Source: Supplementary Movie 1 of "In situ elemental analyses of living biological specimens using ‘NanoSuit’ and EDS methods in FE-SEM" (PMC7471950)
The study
The authors test a way of preparing living, wet specimens (Drosophila larvae and Aloe leaf slices) for scanning electron microscopy and X-ray elemental analysis under high vacuum. The method relies on irradiating whatever material is naturally present at the specimen's surface with an electron beam or plasma, and it is compared with conventional chemical fixation.

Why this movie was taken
It shows the starting animal, a living Drosophila larva at atmospheric pressure, as a basis for the later vacuum and irradiation experiments. The study uses wild-type (Oregon R) third-instar larvae, about 3 mm long, washed in distilled water and briefly blotted before experiments. The frames look like ordinary colour light microscopy in a single panel; no fluorescent marker or stain is mentioned, so colours and bright reflections are simply appearance under the lamp. The first and last frames differ in magnification. No clock or scale bar is visible in those frames, and the frame interval is not given.

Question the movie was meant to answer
What does the outer surface of a living larva look like in air, and is any material visible on it?

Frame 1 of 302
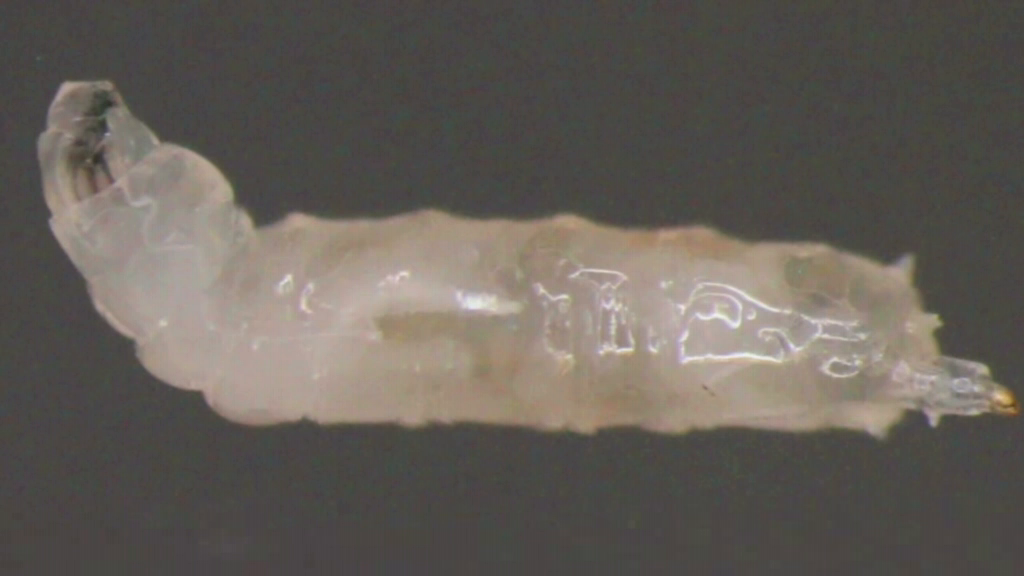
A third-instar *Drosophila* larva is a fluid-filled tube: body-wall muscles squeeze the haemolymph against a flexible cuticle, so pressure serves as its skeleton. The epidermis secretes that cuticle, a chitinous layer beneath thin, lipid-rich outer layers that slow water loss (PMC6980720). Dipteran larvae also carry a natural extracellular substance on top of it. Earlier work by this group turned that substance into a barrier 50 to 100 nm thick by electron or plasma irradiation, and larvae without it became severely distorted in vacuum (PMC9095807). The authors title this movie as that substance covering the living larva, so it shows the raw material in air.

Here the larva is plump and turgid, its segments bulging without the wrinkling expected of a dried animal. Its front end is bent sharply to one side, which probably reflects stronger contraction of the muscles on the inside of the bend, though one frame cannot show movement. The dark feeding skeleton, with its mouth hooks, shows through the clear head cuticle, and the amber-tipped spiracles at the tail are where air enters the tracheae. The pale interior is probably mostly fat body, and the yellowish-brown patch midway is probably gut contents.

Sharp glints outline patches over the rear half, consistent with a smooth, wet surface. By themselves they cannot separate the natural coat from leftover rinse water or glossy cuticle.

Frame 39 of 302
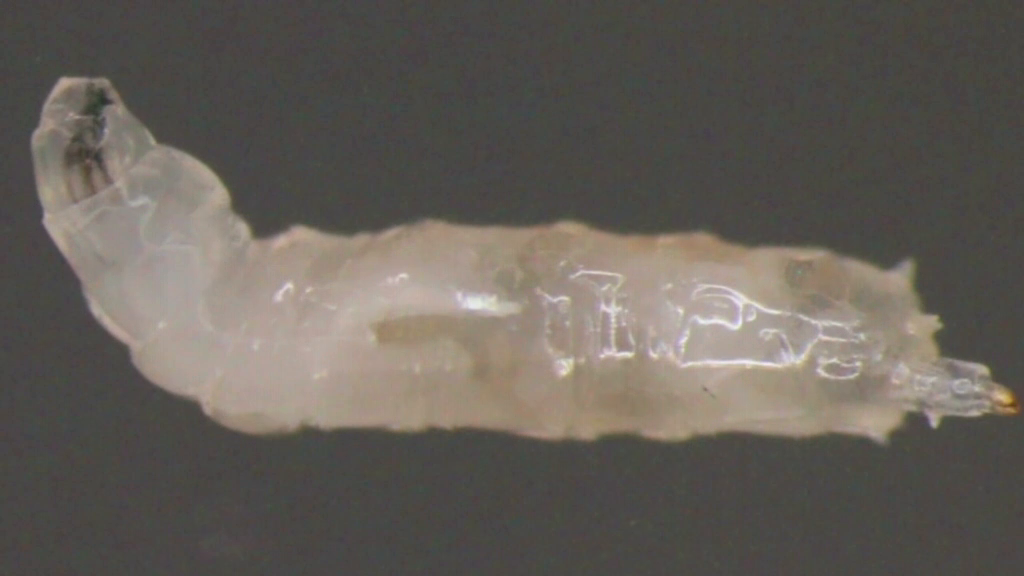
The larva is holding its posture rather than crawling. Its front end stays bent and reaches only slightly farther outward, and the middle of the trunk bows a little away from the head's side, while the tail stays in place. This slow, graded shift probably comes from small changes in body-wall muscle tension redistributing haemolymph pressure, though passive settling could contribute. No contraction wave runs from segment to segment, as it does in crawling larvae, and the mouth hooks make no clear feeding stroke. The gut patch shifts only slightly with the body wall, so there is no sign of gut contents being pushed along.

The body stays plump, with no wrinkling to suggest substantial water loss. The outlined patches over the rear segments keep nearly the same shape, so nothing there visibly spreads or retracts. One glint near the front of the trunk thins into a fine line, most likely because the cuticle tilts or folds as the body shifts; it is not evidence of secretion.

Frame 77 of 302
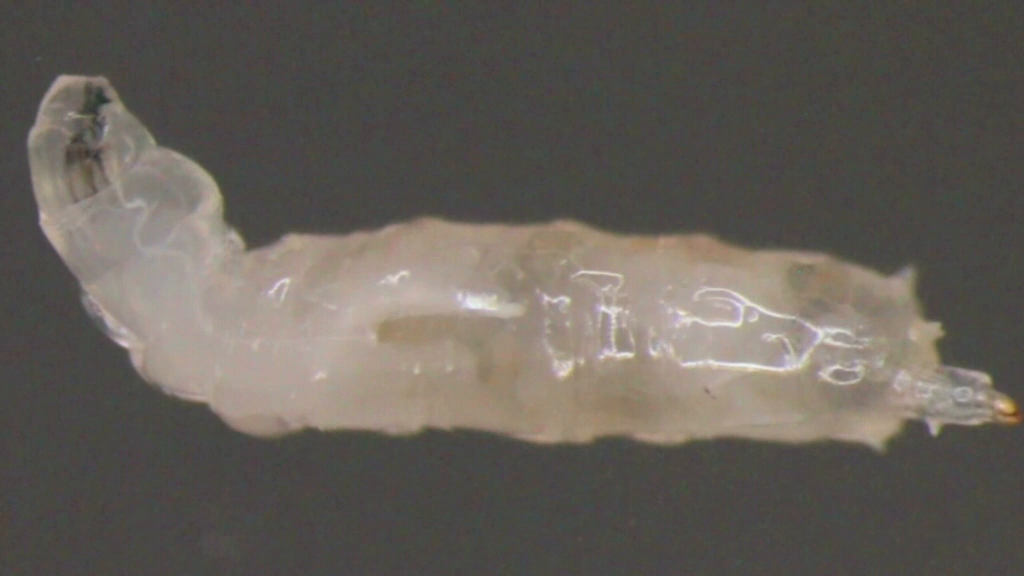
The larva keeps its bent posture but now shifts both ends, again without a crawling wave. The thorax edges outward from the bend while the mouth hooks hardly move. The tail, still until now, begins to swing away from the head's side, by just under 1% of body length. Uneven easing and tightening of body-wall muscles around the haemolymph could do this, with the flexible cuticle taking up the strain; passive settling or a slight roll of the thorax is also possible.

A pale, sinuous line behind the head curves more distinctly. It is probably an air-filled trachea seen through the clear body wall, slack enough to bend as the segments move, although a cuticle fold could look similar.

On the outer side of the bend, a clear, glossy margin appears early and becomes more obvious. It may be transparent cuticle bulging between segments or a liquid film turning into the light; secretion cannot be concluded.

The surface over the rear segments also begins to change. The largest patch keeps most of its outline, but its headward border breaks into fragments beside a rough cuticle band. A thin film drawing back from that band would do this, although tilting of the cuticle as the tail swings could too. The body remains plump.

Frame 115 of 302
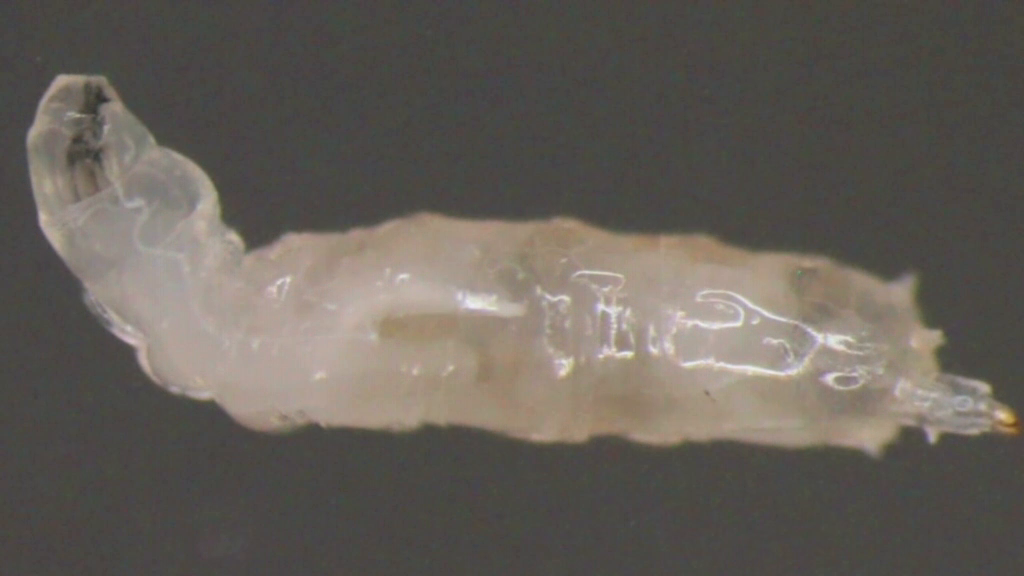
The larva flexes at both ends of its trunk rather than crawling. The tail continues its swing away from the head's side, by a further 0.7% or so of body length, carrying the rear segments with it. Meanwhile the front and middle of the trunk shift slightly the opposite way, partly reversing the earlier bow; the head stays almost in place. Low, uneven tension in the body-wall muscles, acting on pressurised haemolymph, could produce this bending, although passive settling would look similar. The gut patch barely moves, so the gut shows no clear transport of its contents.

On the outer side of the bend, the clear margin becomes more scalloped and extends farther along the trunk. Its lobes probably follow the segments, which favours flexible cuticle bulging and folding as the body shifts, but a thin liquid film over it remains possible.

The largest rear patch loses the last of its headward border, leaving the patch open beside the rough band, while its tailward and lower borders persist. This is consistent with a shrinking film, but the segment is tilting with the tail at the same time, so a moved reflection would also explain it. No secretion is evident.

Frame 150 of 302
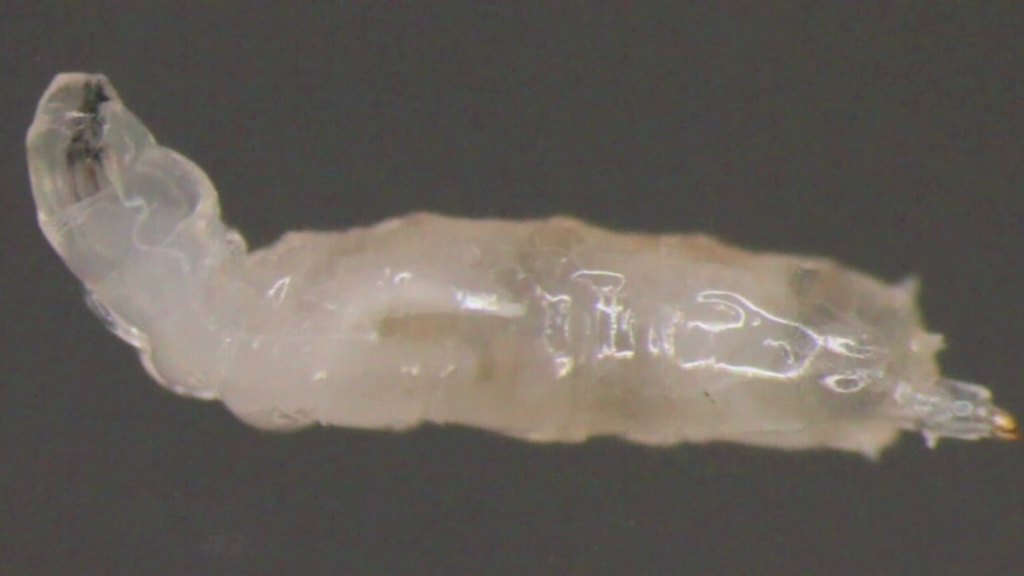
The larva is now nearly still: the front and middle of the trunk have stopped shifting, and only the tail creeps on, more slowly, away from the head's side. The head, the mouth hooks, the bend behind the thorax and the gut patch keep their places, with no crawling wave, feeding stroke or clear gut transport. Steady, low body-wall muscle tension against pressurised haemolymph could hold this bend. A relaxed larva kept in shape by internal pressure and cuticle stiffness would look the same, and stillness alone says nothing about whether it is healthy or inactive.

The posterior spiracles stay extended on their clear stalk, leaving the tracheal openings exposed to air, but the frames cannot show gas exchange.

The scalloped outer margin and the outlined patches on the rear segments hold their shape, and the border already lost from the largest patch does not return. With no further retraction and no wrinkling, there is no sign of secretion or marked water loss, although the unknown frame interval limits what this says about drying.

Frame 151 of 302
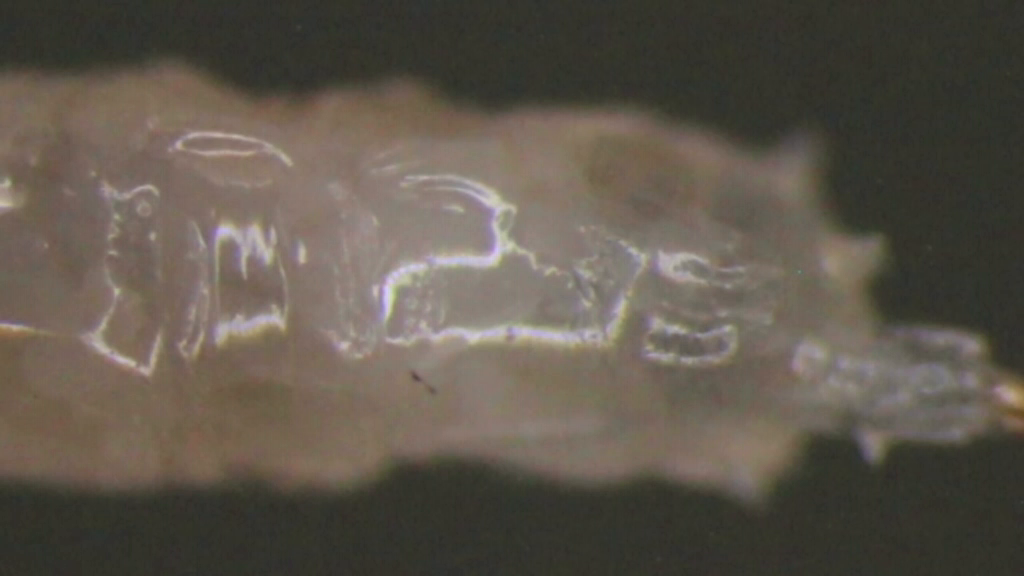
The larva has not visibly done anything new: the view cuts to its rear segments at higher magnification, and the time skipped is unknown. Differences in the patch outlines from the wider view therefore cannot be read as secretion, spreading or drying.

The closer view shows how the cuticle is built. Smooth, glossy areas lie between narrow, roughened bands running across the body, probably segment borders with folds and tiny cuticle projections made by the epidermis. In crawling larvae, bands of such projections are planted on the ground in each segment, with smooth cuticle between them (PMC11265794). The bright outlines turn jagged in places, as expected where a wet surface meets this relief. They could mark the edges of a thin liquid film, but mirrored lamplight on curved cuticle would look similar.

Pointed papillae ring the tail. They are probably the terminal sensory cones, which in *Drosophila* carry several sensilla each (PMC12169854). The rear segments still look plump, without obvious collapse.

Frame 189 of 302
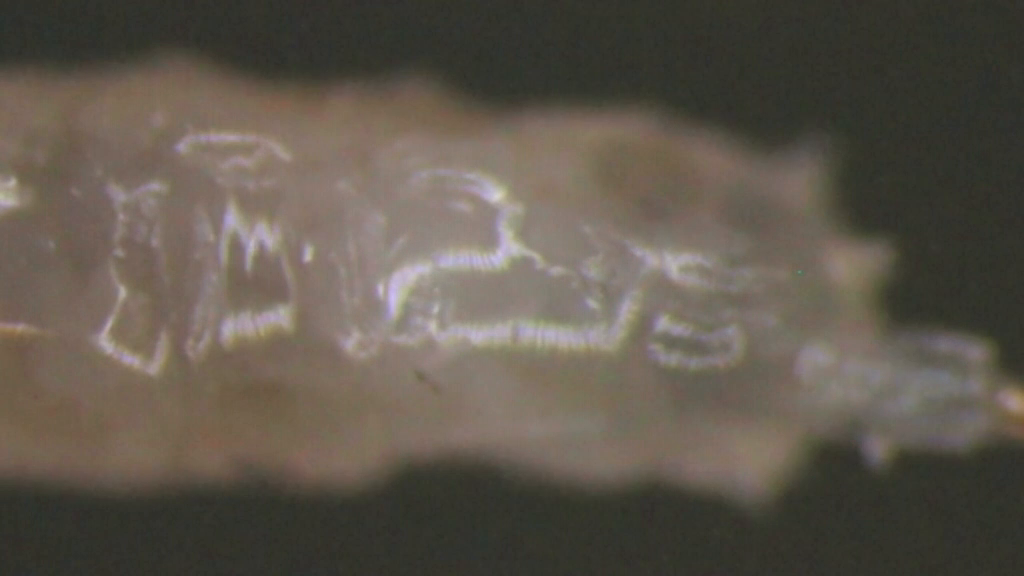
The larva's tail swings slightly away from the head's side, turning the spiracle stalk and papillae relative to the rear trunk, while the segment borders hold their arrangement. No peristaltic wave passes, and no wrinkling suggests marked water loss. Low muscle tension or passive settling could move the tail this way.

One segment's surface begins to change late in the interval. At its zigzag outline, the peak nearest the head rises toward the next glint on the same segment, and that oval glint starts to break up. Focus also drifts, broadening every outline into fine, regular stripes that probably come from the lamp. But blur alone would not reshape one segment's pattern and leave the larger patches in form. The shift of the body could tilt this patch of cuticle, or a thin liquid film could be starting to redistribute. The stripes show that the outlines are mirrored light, which either a liquid film or smooth bare cuticle can supply. No secretion is evident.

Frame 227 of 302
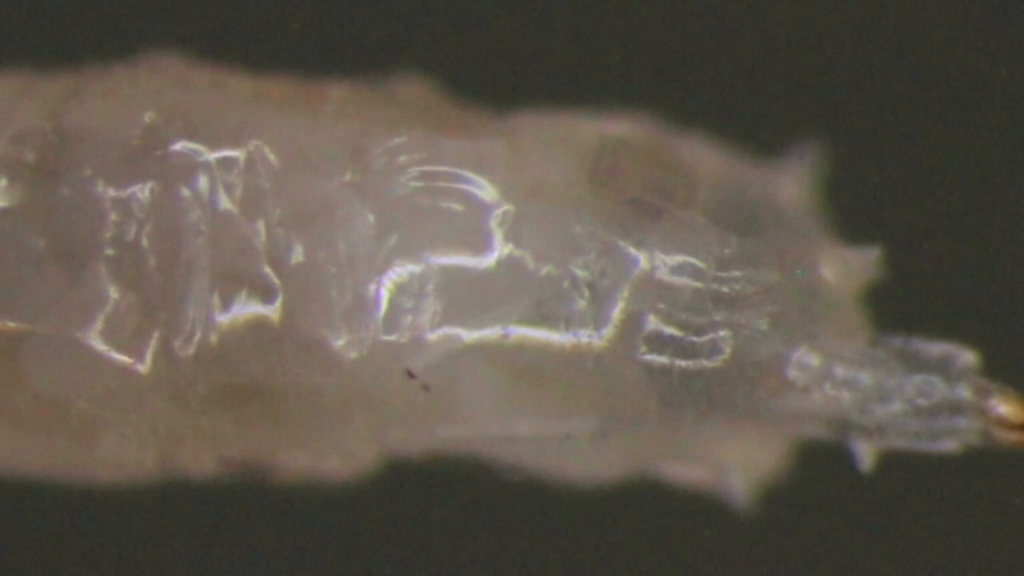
One segment of the larva now undergoes a marked, local surface change. Its zigzag reflection is remodelled step by step: the uppermost peak joins the neighbouring glint, the inner peaks merge, the edge nearest the head breaks, and a slanting edge sweeps tailward across the patch. The lower border draws in only slightly. The larger patches behind it keep their outlines; in the next segment forward, only a small ring-shaped glint breaks into short streaks.

This edge probably belongs to a thin liquid film drawing back between the rough cuticle bands. The authors' title names the surface material as natural extracellular substance, but rinse water, alone or mixed with it, would look the same. The body margins shift a little toward the head's side at first, so tilting of the cuticle may contribute. They are almost still later, while the edge is sweeping, so muscle tension moving a reflection is less likely. Nothing shows secretion.

The regular stripes collapse into thin lines as focus returns, supporting their origin in the lamp, and the remodelling continues in sharp focus. No peristaltic wave or wrinkling appears.

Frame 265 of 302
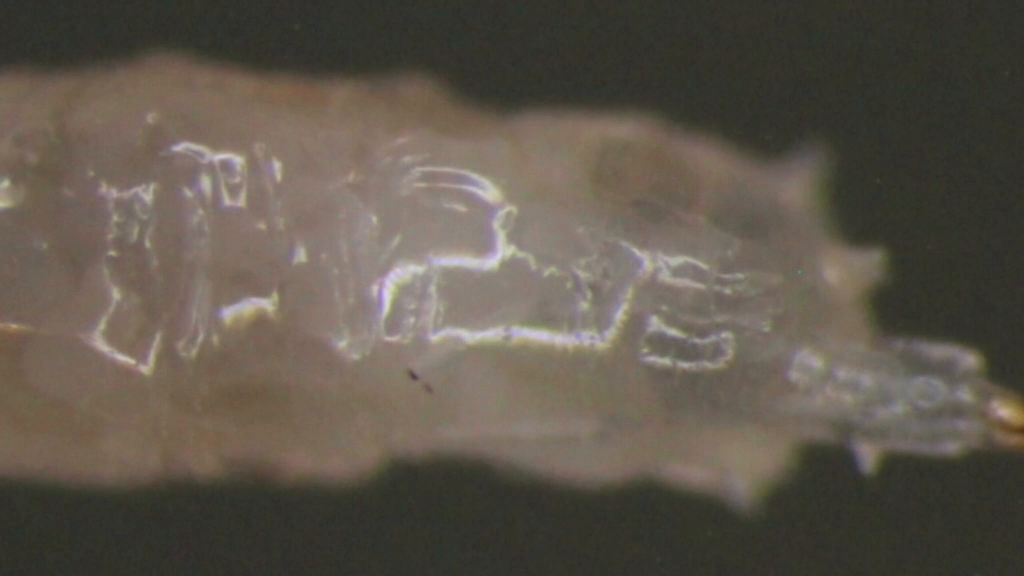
The larva's remodelling segment now finishes its surface change and settles. The slanting edge between its two rough cuticle bands continues tailward, breaks up against the rear band and is gone about a third of the way through the interval. A small closed loop, a few fragments along the rear band and a short crescent at the lower margin are left, and these then barely change.

This one-way sweep that ends at a rough border is what a shrinking liquid film would do: its edge retreats across smooth cuticle, and remnants lodge among folds and projections. The film may be the natural extracellular substance named in the authors' title, residual rinse water, or both, and the frames cannot say whether it is evaporating or draining. Muscle tension seems less likely, because the body margins and segment borders stay put during the sweep and the old pattern does not return, although a small lasting dimple could still mimic it.

The larger patches farther back keep their outlines, so they could be thicker liquid or simply glossy cuticle. Plump segments without new wrinkles suggest that any drying involves the surface, not the animal's body fluid. No secretion is evident.

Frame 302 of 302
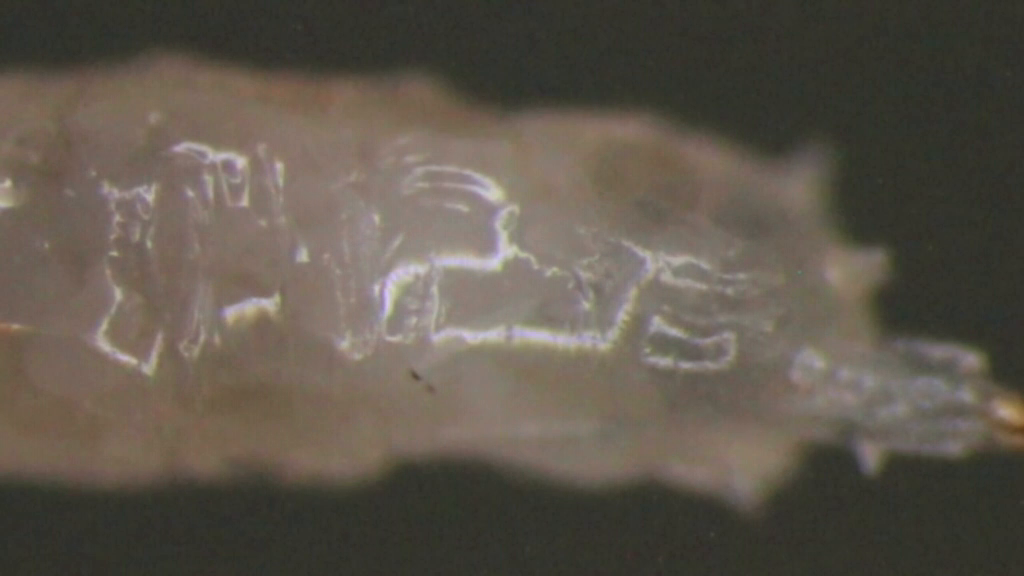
The larva's rear segments are at rest to the end, with no peristaltic wave, spiracle-stalk movement or new wrinkling. Haemolymph pressure and cuticle stiffness are probably enough to hold this shape, but stillness alone cannot show how active the animal is.

The remodelled segment also stays settled: its small loop and lower crescent persist, and the lost slanting edge does not return. This is what a film that had retreated to remnants trapped in cuticle folds would look like, though a lasting dimple in the body wall still fits. The larger patches and the closed outline near the tail keep their edges, which either glossy cuticle or a thicker, more stable layer of surface liquid could do.

In air, then, the larva shows a smooth, reflective surface interrupted by rough segment bands. The authors' title attributes a covering of extracellular substance to this surface; the movie fits a liquid coat in at least one segment, but reflected light cannot identify the material, and no secretion is seen.

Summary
The larva keeps its shape as a pressurised tube: body-wall muscles and flexible cuticle enclose haemolymph. The epidermis secretes the cuticle, whose outer layers limit water loss. Between frames 1 and 77 the larva stays bent; its trunk bows away from the head's side and its head and thorax edge outward, without a crawling wave. From about frame 58 the tail swings away from the head's side, about 2% of body length by frame 150, while the middle of the trunk partly reverses its bow. By frame 150 only the tail still creeps. Uneven low muscle tension probably made these shifts, though passive settling could contribute. Over frames 46 to 95 the largest rear patch loses its headward border.

At frame 151 the view cuts to the rear segments, where smooth cuticle alternates with rough transverse bands. One segment's surface pattern starts to change at about frame 185; an edge then sweeps tailward, breaks up at the rear band by about frame 240 and leaves remnants that persist to frame 302. Its bright outlines lose more than half their signal, while the patches on the neighbouring segments lose about 5% or less. Retreat of a thin liquid film is the likeliest cause, but a lasting cuticle dimple could mimic it. The body stays plump. Frame numbers are the only times available.

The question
The movie answers partly. In air, the larva's surface is smooth and glossy, crossed by rough segment bands, with pointed papillae around the tail and an extended spiracle stalk (frames 1, 77 and especially 151). The authors title the movie as natural extracellular substance covering the larva, and such a substance is reported on dipteran larvae (PMC9095807). The best visible evidence for a liquid coat is the changing segment: its edge at frame 227 has gone by frame 302, leaving fragments, and the body margins are almost still while it sweeps. The movie cannot tell extracellular substance from rinse water; the supplement says the unirradiated substance dissolves in water, so the two could mix. The stable reflections farther back could be thicker liquid or bare cuticle. No secretion is seen, and the movie cannot test what irradiation does to the surface.

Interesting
1. The moving edge stops at a rough cuticle band (frames 227 to 241), and the largest patch earlier drew back from another (frames 46 to 95). Folds or projections may pin liquid and keep parts of the surface coated longer. I am moderately confident in a film in the first case, less so in pinning, and low for the second, because the tail was tilting. Unwashed, washed and fully dried larvae, with dyed rinse water and controlled humidity, would test film, origin and pinning.

2. The larva adjusts its bend without peristalsis, first the trunk and then the tail (frames 1 to 150). Tonic muscle activity could steer posture separately from crawling. My confidence is low, because settling or rolling looks similar. Muscle calcium imaging alongside body tracking, with paralysed larvae as controls, would separate these.

3. A sinuous line in the thorax curves more as the front segments shift (frames 1 to 77). If it is a trachea, slack may let the airway follow body movement without being stretched. The change in shape is visible, but its identity is only probable. A tracheal fluorescent reporter, imaged in three dimensions during bending, would identify it and measure its strain.

